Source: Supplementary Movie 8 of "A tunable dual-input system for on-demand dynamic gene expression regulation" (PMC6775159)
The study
The authors combine a doxycycline (Doxy)-inducible promoter, which controls transcription, with a destabilising domain (DD) that marks the fused protein for degradation unless trimethoprim (TMP) is present. They test how far protein levels can be controlled with the two drugs.

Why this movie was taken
It applies computer feedback control to a signalling protein. Wild-type mouse embryonic stem cells carrying inducible DD-mCherry-β-catenin S33Y (constitutively active) are pre-treated with Doxy/TMP and filmed in a microfluidic chip. After a 120 min calibration with both drugs, a relay controller gives Doxy (100 ng/mL) plus TMP (10 nM) when measured fluorescence is below the reference, and plain medium when above. Top left: cells, apparently transmitted light; top right: mCherry fluorescence, with clock. Middle plot: normalised cell fluorescence (red) and reference (blue, 50% of the calibration average). Bottom plot: Doxy/TMP input (black; 1 on, 0 off). One frame per 60 min, from -120 to 1260 min; control starts at 0. No scale bar.

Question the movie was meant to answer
How does the fluorescence of the tagged β-catenin behave relative to the reference under this control?

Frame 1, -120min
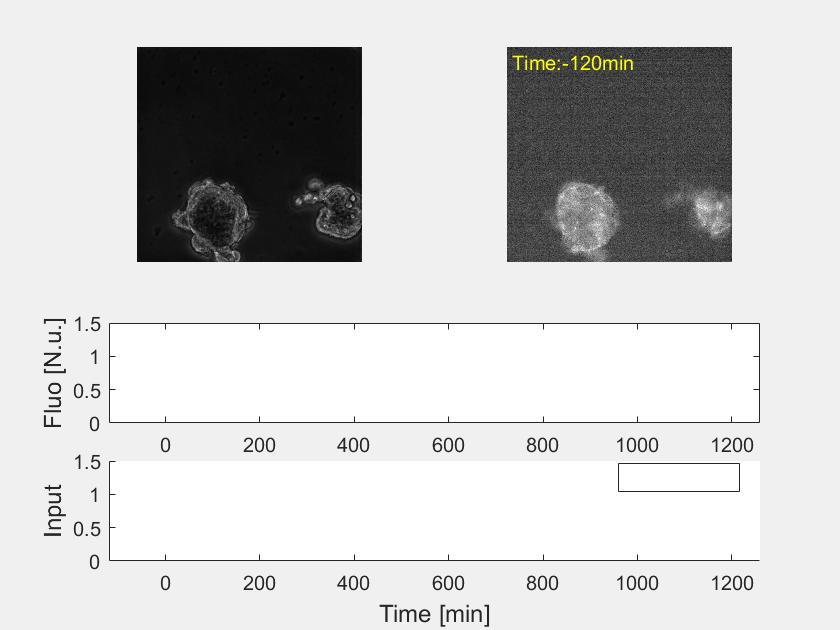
These mouse embryonic stem cells carry a β-catenin whose supply and survival are both set by drugs. Doxy switches on transcription of the transgene, and TMP binds the destabilising domain and keeps the new protein from the proteasome. Normally the destruction complex phosphorylates β-catenin and marks it for degradation unless Wnt is present. The S33Y mutation removes one of those phosphorylation sites, so the fusion largely escapes that route and its turnover should depend mainly on the DD. mCherry reports only this fusion, not the cells' endogenous β-catenin, and says nothing directly about target-gene activity. The experiment asks whether switching both drugs together can hold the protein at half its induced level, given the delays of transcription, translation, mCherry maturation and decay.

At the start of calibration the cells are in the induced state left by pre-treatment. They sit in two compact colonies, as cohesive stem cells typically do, and both fluoresce clearly above background. The signal fills the larger colony almost evenly: a band just inside its rim is only a few per cent brighter than the core, with thin lines and spots inside. Those lines would fit β-catenin bound to cadherin at cell contacts, but there is no clear enrichment at the colony edge, and thickness and blur prevent firm localisation. A few small rounded bodies beside the second colony are probably loose or dying cells. Both colonies are cut by the field edge, so the average describes only the imaged cells. No fluorescence or input trace has been plotted yet.

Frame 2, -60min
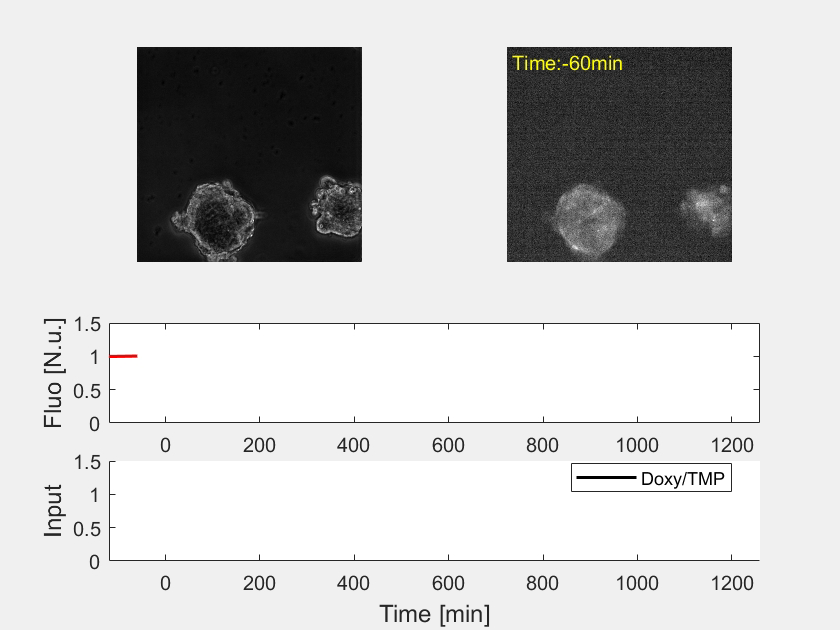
The cells are holding the tagged β-catenin near a steady state: with both drugs present, synthesis of new fusion roughly balances its degradation and dilution by growth. The fluorescence trace is flat at about 1 over this hour. Normalising to the calibration average sets that level, but the flatness suggests that pre-treatment had already brought the pool close to its plateau. The colonies look dimmer, but the background darkens in step, and their contrast relative to image noise is almost unchanged, so this is display scaling and not protein loss.

The larger colony stays compact and becomes slightly rounder, as cohesive cells adjust their contacts. The fusion keeps the same distribution in it: the patchiness and the slight brightening just inside the rim are as before, with a faint internal line and one bright patch on the rim. The loose bodies beside the second colony are no longer separate, while rounded cells now sit along its edge. Some may have rejoined it, or been washed away. Feedback has not started.

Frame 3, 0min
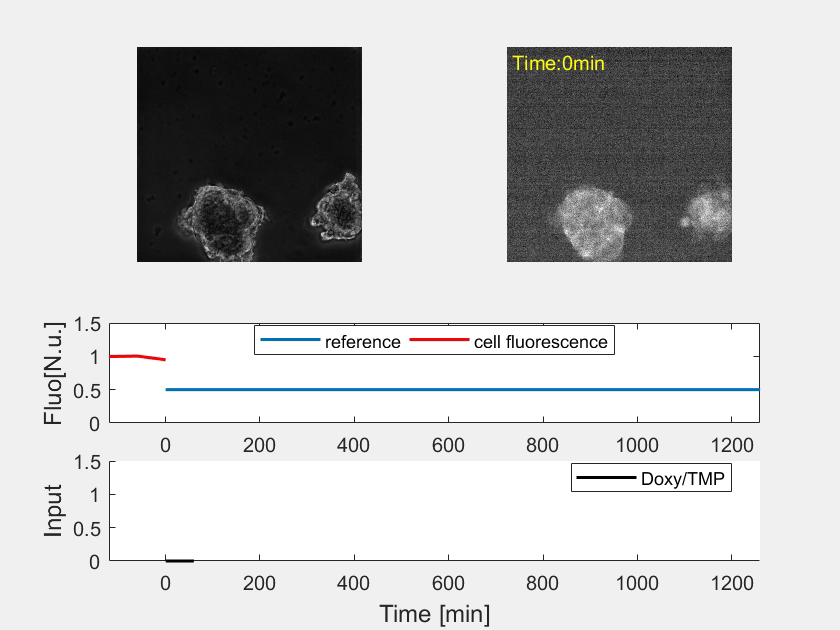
Control now begins, and because the cells hold nearly twice the target amount of tagged β-catenin, the controller withdraws both drugs: the input is 0 for the coming hour, with the trace at about 0.95 against a reference of 0.5. The 5% dip came while Doxy and TMP were still supplied, so it cannot be a response to washout. A small fluctuation, bleaching or the colony's change of shape could each explain it. The brighter colonies do not contradict it, since the background has brightened too.

The cells of the larger colony have rearranged from a near-sphere into a tapered, lobed mass while staying cohesive. The fusion is spread as it was throughout calibration, with mild unevenness and a few brighter spots, compatible with fusion at cell contacts but also with overlapping cells. The reshaping has therefore not visibly redistributed it.

From here, TMP loss should expose the existing fusion to the proteasome, while Doxy loss should cut new synthesis more slowly, as remaining mRNA is still translated.

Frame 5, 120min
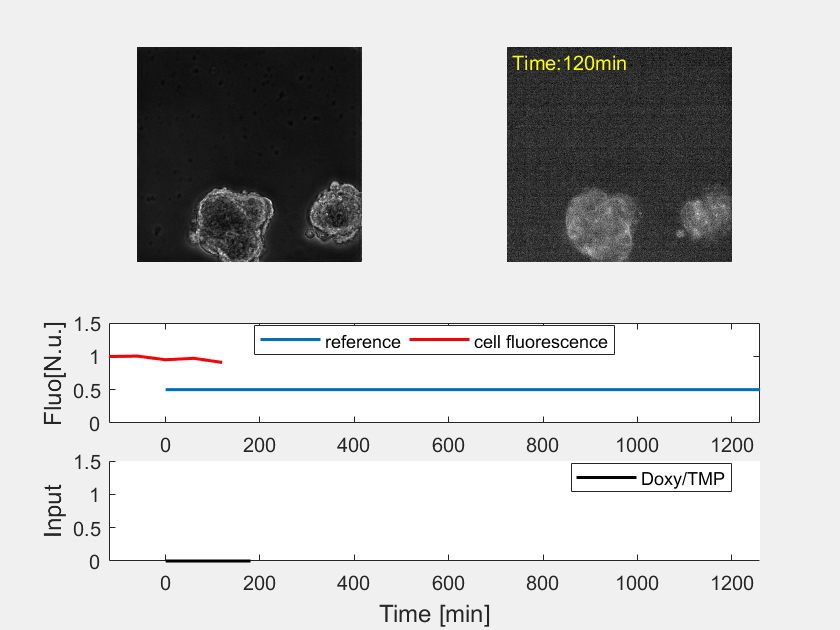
The cells keep most of their tagged β-catenin through two hours without either drug. The trace edges up to about 0.97 at 60 min, then falls to about 0.91, so the controller leaves the input at 0. That last drop is hardly larger than the dip before washout, so it may be the start of decay but does not yet prove it.

The expected exposure of the fusion to the proteasome is therefore not showing as rapid loss. Slow TMP exit from compact colonies, translation of remaining mRNA and maturation of already-made mCherry could all contribute. In the study's companion run with DD-mCherry carrying no β-catenin, however, the signal fell about 17% within the first hour of washout and roughly halved by three hours, so these general delays probably do not explain everything, although those colonies were flatter. The β-catenin partner probably slows turnover, perhaps through binding to cadherin, which holds a stable membrane pool in other cells (PMC3166074).

The larger colony's cells shift into two bulging lobes separated by a shallow cleft, and the second colony rounds up. Both stay cohesive, with mCherry still uneven at rims and in internal streaks.

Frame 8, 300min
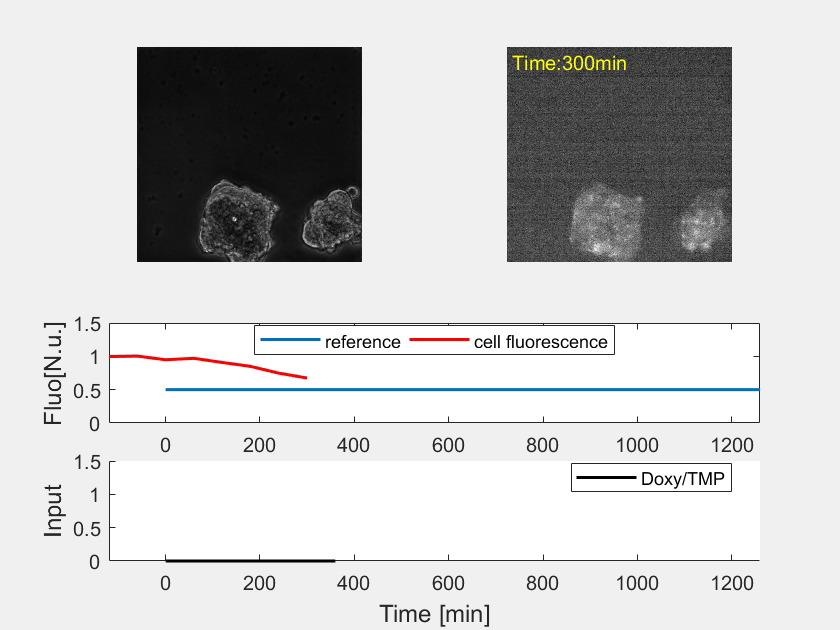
The cells are now clearly losing tagged β-catenin, since destruction and dilution outpace any remaining synthesis. Without either drug, the trace falls steadily from about 0.91 to 0.85, 0.75 and 0.67, so the drop at 120 min now looks like the start of real decay. The level is still above 0.5, and the controller keeps the input at 0.

The loss is slow at first and faster after 180 min, as expected if TMP and transgene mRNA run down before the proteasome's effect dominates. Over the last two hours the apparent half-time is about 6 h. Mouse embryonic stem cells commonly double in about 12 h or more, so dilution alone probably cannot explain it; bleaching could contribute. The colonies also stand out less from their background.

The larger colony's cells close the cleft and form one angular mass, while the second becomes more lobed. Both stay cohesive as the fusion declines, with bright patches persisting, perhaps at contacts or in thicker regions.

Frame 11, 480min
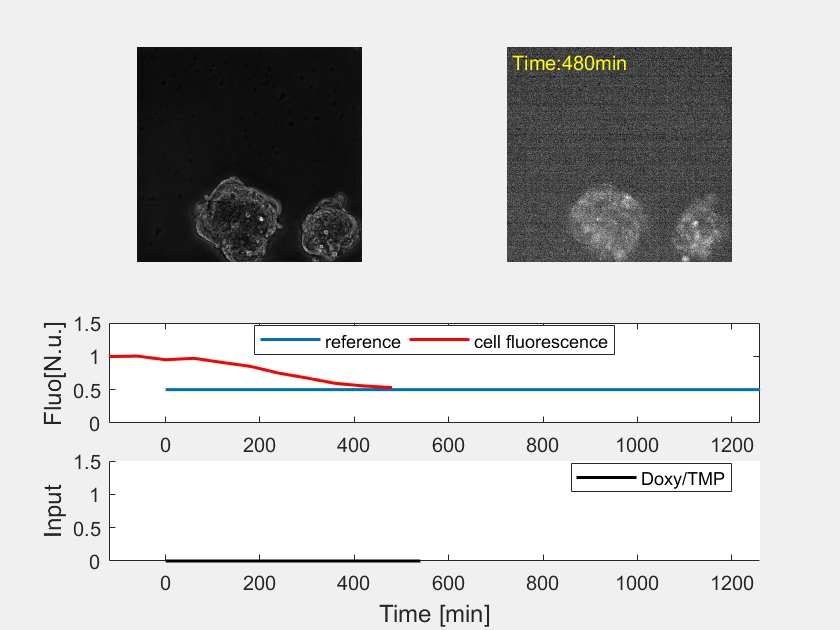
The cells are still losing tagged β-catenin, but more slowly as they near the target. The trace falls from about 0.67 to 0.60, 0.56 and 0.53, so the controller keeps both drugs off. The fractional loss also shrinks, and over the last two hours the apparent half-time lengthens to about 12 h, so this is not one simple exponential decay. Probably the unstable fusion goes first, leaving a slower pool, perhaps held in cadherin complexes, or leaky expression sustains a low level. The colonies' own contrast over the surrounding medium has fallen by about half as well, so background light from the medium is not creating much of a floor; cell autofluorescence still could.

The larger colony's outer cells push out thin, rounded flaps around a denser core. mCherry stays mostly over that core, as expected if the flaps are thin. The second colony becomes more compact. More small, bright round bodies appear on both colonies from 360 min, possibly dying or mitotic cells. In the second colony bright spots now supply roughly a fifth of its mCherry signal, so part of what is measured there may not be typical cells. Neither colony breaks apart as the fusion nears half its induced level.

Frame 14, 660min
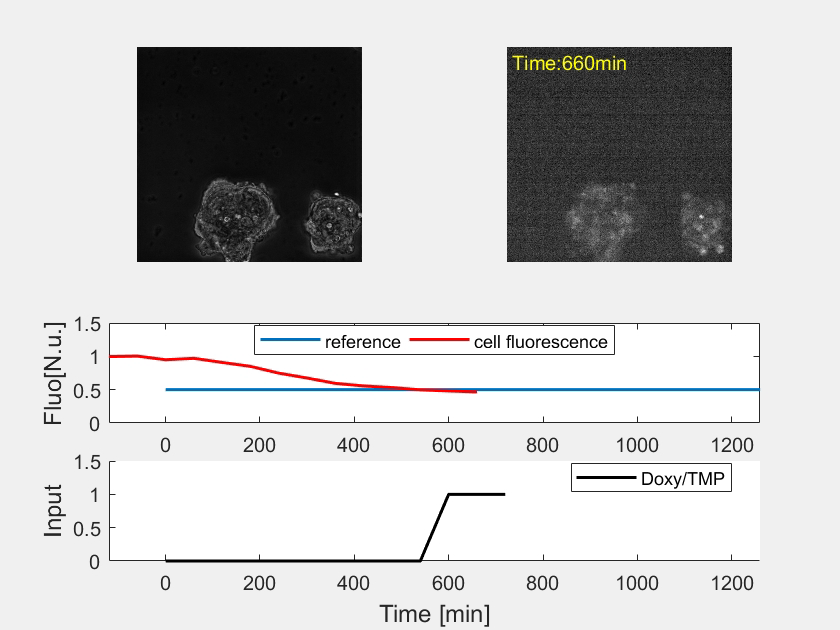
The cells have reached the target, and the controller now resupplies both drugs, but their stock of tagged β-catenin has not begun to rise. The trace meets 0.5 at about 540 min and drifts to roughly 0.48 and 0.47, while the input switches to 1. The sloping input line only joins hourly points, so drugs have been present for about one to two hours.

This small undershoot fits the delay in rebuilding the protein. TMP can protect fusion quickly, but after nine hours without Doxy the cells probably have little transgene mRNA, so new transcription, translation and mCherry maturation must come first. The decline keeps slowing, but that began before resupply, so it is not yet evidence of rescue.

The larger colony's dim mCherry becomes patchier, suggesting uneven retention between cells or thickness differences. Bright round bodies persist at the second colony's edge; if these are dying cells, their autofluorescence could add to the measured floor. Both colonies remain cohesive.

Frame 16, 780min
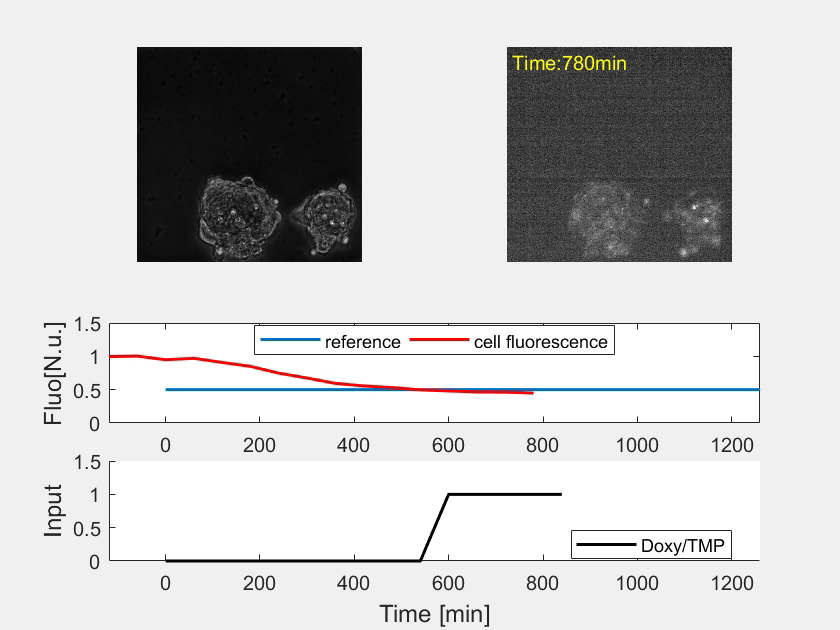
The cells still have not rebuilt their tagged β-catenin, although Doxy and TMP have now been back for roughly three to four hours. The trace slips from about 0.47 to 0.45, some 10% below the reference, so the controller holds the input at 1.

TMP binding alone evidently has not restored the pool, as expected if little newly made fusion is available to protect. Transcription restarting from a nearly silent promoter remains the likely bottleneck, though mCherry maturation and drug entry into compact colonies may add delay. A 12 h doubling would dilute a stable protein by about 11% in two hours, yet the signal drops only about 4%. Some synthesis may therefore already offset the loss, but slow growth or a background floor would look the same.

The second colony's cells extend a tapered lobe toward the larger colony, with faint mCherry in it. More rounded cells protrude from both margins, and bright spots persist in the second colony; whether these are dying or mitotic cells remains unclear.

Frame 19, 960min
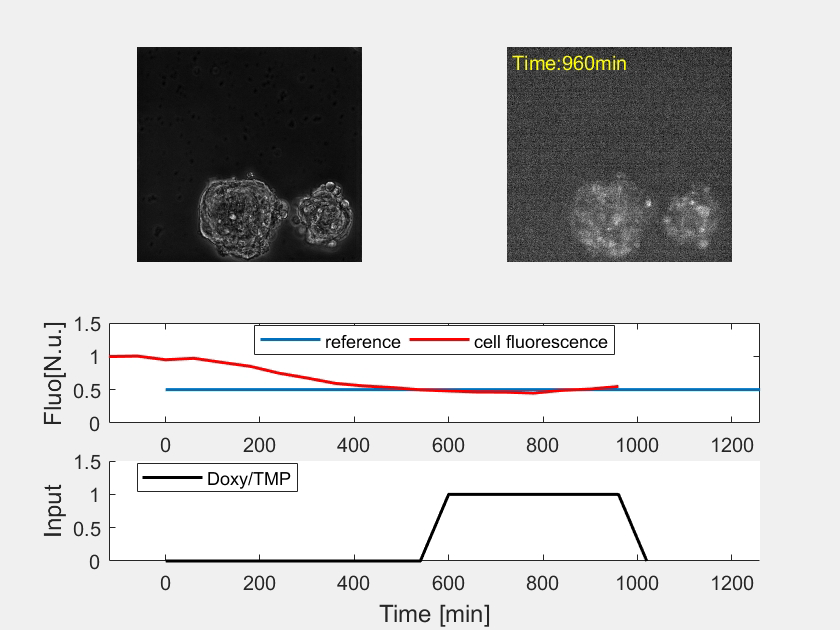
The cells are now rebuilding their tagged β-catenin: synthesis and protection finally outpace loss. The trace turns upward after 780 min, climbing from about 0.45 to 0.49, 0.51 and 0.55, roughly 3 to 4 h after Doxy and TMP returned. Such a lag fits promoter restart, translation and mCherry maturation in series. The study's companion run with unfused DD-mCherry also kept falling for 2 to 3 h after its drugs returned, so most of the delay probably lies in restarting expression and not in β-catenin itself. The controller now withdraws both drugs. It kept them on at 900 min although the trace was already slightly above 0.5, so the relay may have a small tolerance band.

The gain is shared: contrast over background rises by about a fifth in the larger colony and a tenth in the second. mCherry is uneven in both, but no more so than at 780 min, so there is no sign that only a few cells re-induced; the patchiness arose earlier, as the fusion declined. The second colony retracts its tapered lobe and rounds up. A large round cell on the larger colony's facing edge, present at 840 and 900 min, gives way to a cluster of small bodies, possibly a dying, fragmenting cell; the bright mCherry spot beside it was already there at 780 min. mRNA and residual TMP could still push the level higher.

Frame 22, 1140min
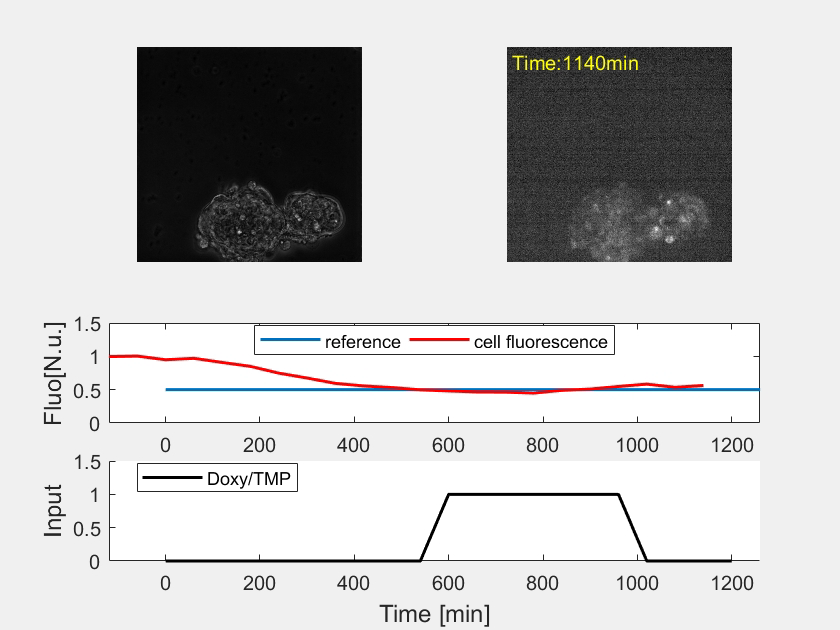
The cells overshoot the target slightly and then stop accumulating tagged β-catenin, with loss now roughly matching residual synthesis. After the drugs are withdrawn, the trace still climbs from about 0.55 to 0.58 at 1020 min, then reads about 0.54 and 0.57, so the input stays at 0. The extra rise is probably remaining mRNA and maturing mCherry, with TMP still leaving the cells. The last wobble is no larger than the fluctuation around 0 min. The first washout also took about two hours before clear decay, so this plateau could still reflect the same lag.

The average hides a difference between the colonies. From 1020 to 1140 min the larger colony's contrast over background falls by about 8%, while the second colony's rises by about 5%, the rise coming mainly from bright mCherry spots near the contact, which may be strong expressors or dying, autofluorescent cells. The larger colony also meets the field edge and looks less sharp, so cropping or focus could account for part of its drop.

The two colonies come into contact: a pale rounded cell bridges the gap at 1020 min, more rounded cells fill it, and by 1140 min the colony edges abut. The images cannot show whether cadherin junctions form.

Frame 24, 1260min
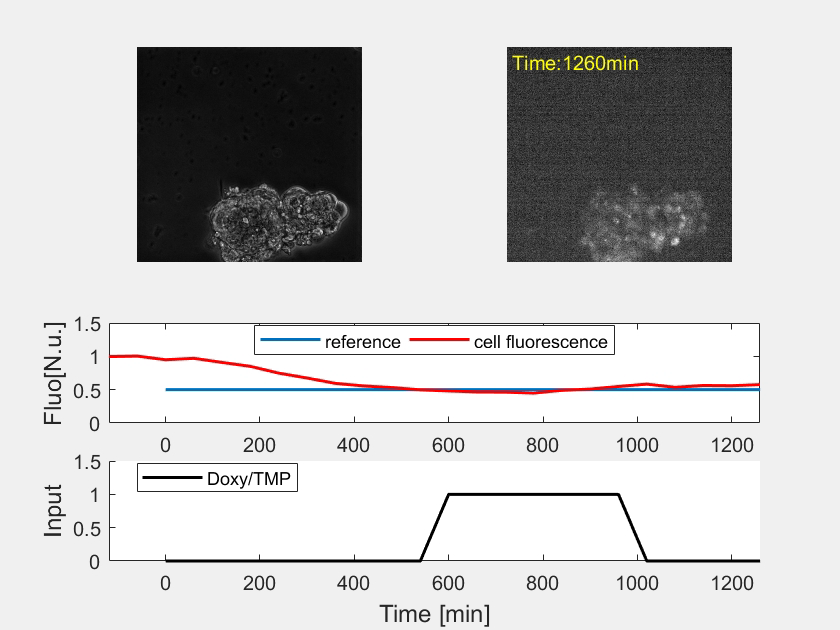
The cells are not losing tagged β-catenin as expected: with both drugs off for about four to five hours, the trace stays near 0.56 and ends at about 0.58. After a similar time in the first washout it had dropped by roughly a quarter, so a simple delay no longer accounts for the plateau. If much of the signal is slow-turnover fusion, real decay of the newly made part would be hard to see; leaky expression or residual TMP could also sustain it. Bright, possibly dying cells raise the second colony's share but do not explain the plateau, because the typical (median) signal in both colonies is also level since 1020 min, to within about 5%. In the companion run with unfused DD-mCherry a second washout did lower the signal, from about 0.56 to 0.42 in under four hours, which again points to something slow about the β-catenin fusion.

The colonies broaden their contact, and the second colony's outer cells bulge while small round bodies crowd its lower margin. mCherry is patchiest there, with spots giving about a quarter of that colony's signal, though cell overlap and field-edge cropping could bias the average.

Overall, feedback halved the fusion and kept it at about 0.45 to 0.58 after reaching target. With one drug pulse and no second decline, durable regulation remains unproven.

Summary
In these mouse embryonic stem cells, Doxy drives transcription of DD-mCherry-β-catenin S33Y and TMP shields the fusion from degradation; mCherry reports its amount, not its signalling activity. During calibration (-120 to 0 min) the cells held a near-steady pool, about 1 falling to 0.95. Both drugs were withdrawn at 0 min. The pool changed little for about two hours, then declined through 0.68 at 300 min to 0.5 at about 540 min, slowing as it fell. Unfused DD-mCherry in a companion movie halved in about three hours, so the β-catenin partner probably slows turnover, in addition to any TMP and mRNA run-down. Drugs returned between 540 and 600 min, yet the level sank to 0.45 at 780 min before rising to 0.55 at 960 min, a lag that fits promoter restart, translation and mCherry maturation. After the second withdrawal (960 to 1020 min), it peaked near 0.58 and stayed at about 0.54 to 0.58 until 1260 min. The two colonies remained cohesive, reshaped repeatedly, were bridged by a rounded cell at 1020 min and abutted by 1140 min.

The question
The movie answers this partly. Tagged β-catenin fell from nearly twice the reference, reached it at about 540 min, and then stayed close: about 10% below at 780 min, about 17% above at 1020 min and 15% above at the end. The frames at 120, 480, 960 and 1260 min show the decline, arrival, recovery and final offset. Contrast of the colonies over the medium follows the trace closely, so the fall is not much blunted by medium background, and both colonies rose under renewed drugs, which supports real control of the protein. However, there was one drug pulse, no second return to the reference, and the last five hours sat above it with drugs off. Only one field is shown, both colonies are partly cropped, and cell autofluorescence was not measured.

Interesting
First, the second washout produced no clear decay, whereas the first lost roughly a quarter in a similar time. Bright spots do not explain it, since the median signal was level too. A slow-turnover pool, leaky expression or residual TMP could. In another companion run, whose construct is not stated in the material checked, mCherry stayed near 0.9 or higher through 21 h with drugs off, so persistence is not unique to this field. The difference is clear; the cause is not. Cycloheximide chase, with untagged cells measuring background, would help.

Second, mCherry became patchier as the fusion declined (480 and 660 min), and not further during re-induction. Cells may lose the fusion at different rates, so the average could hide cells far from target; at the end the second colony was brighter than the larger one, reversing their order at the start. I am moderately unsure, because thickness, cropping and dying cells also make differences. Confocal single-cell tracking with a constitutive nuclear marker and a death dye would test it.

Third, the colonies joined while β-catenin was near half its induced level. Contact is clear in projection, but true adhesion and any role of the fusion are speculative, since growth or crowding could suffice. E-cadherin imaging and matched colony pairs held at different fusion levels, including none, would show whether junctions form and whether dose matters.

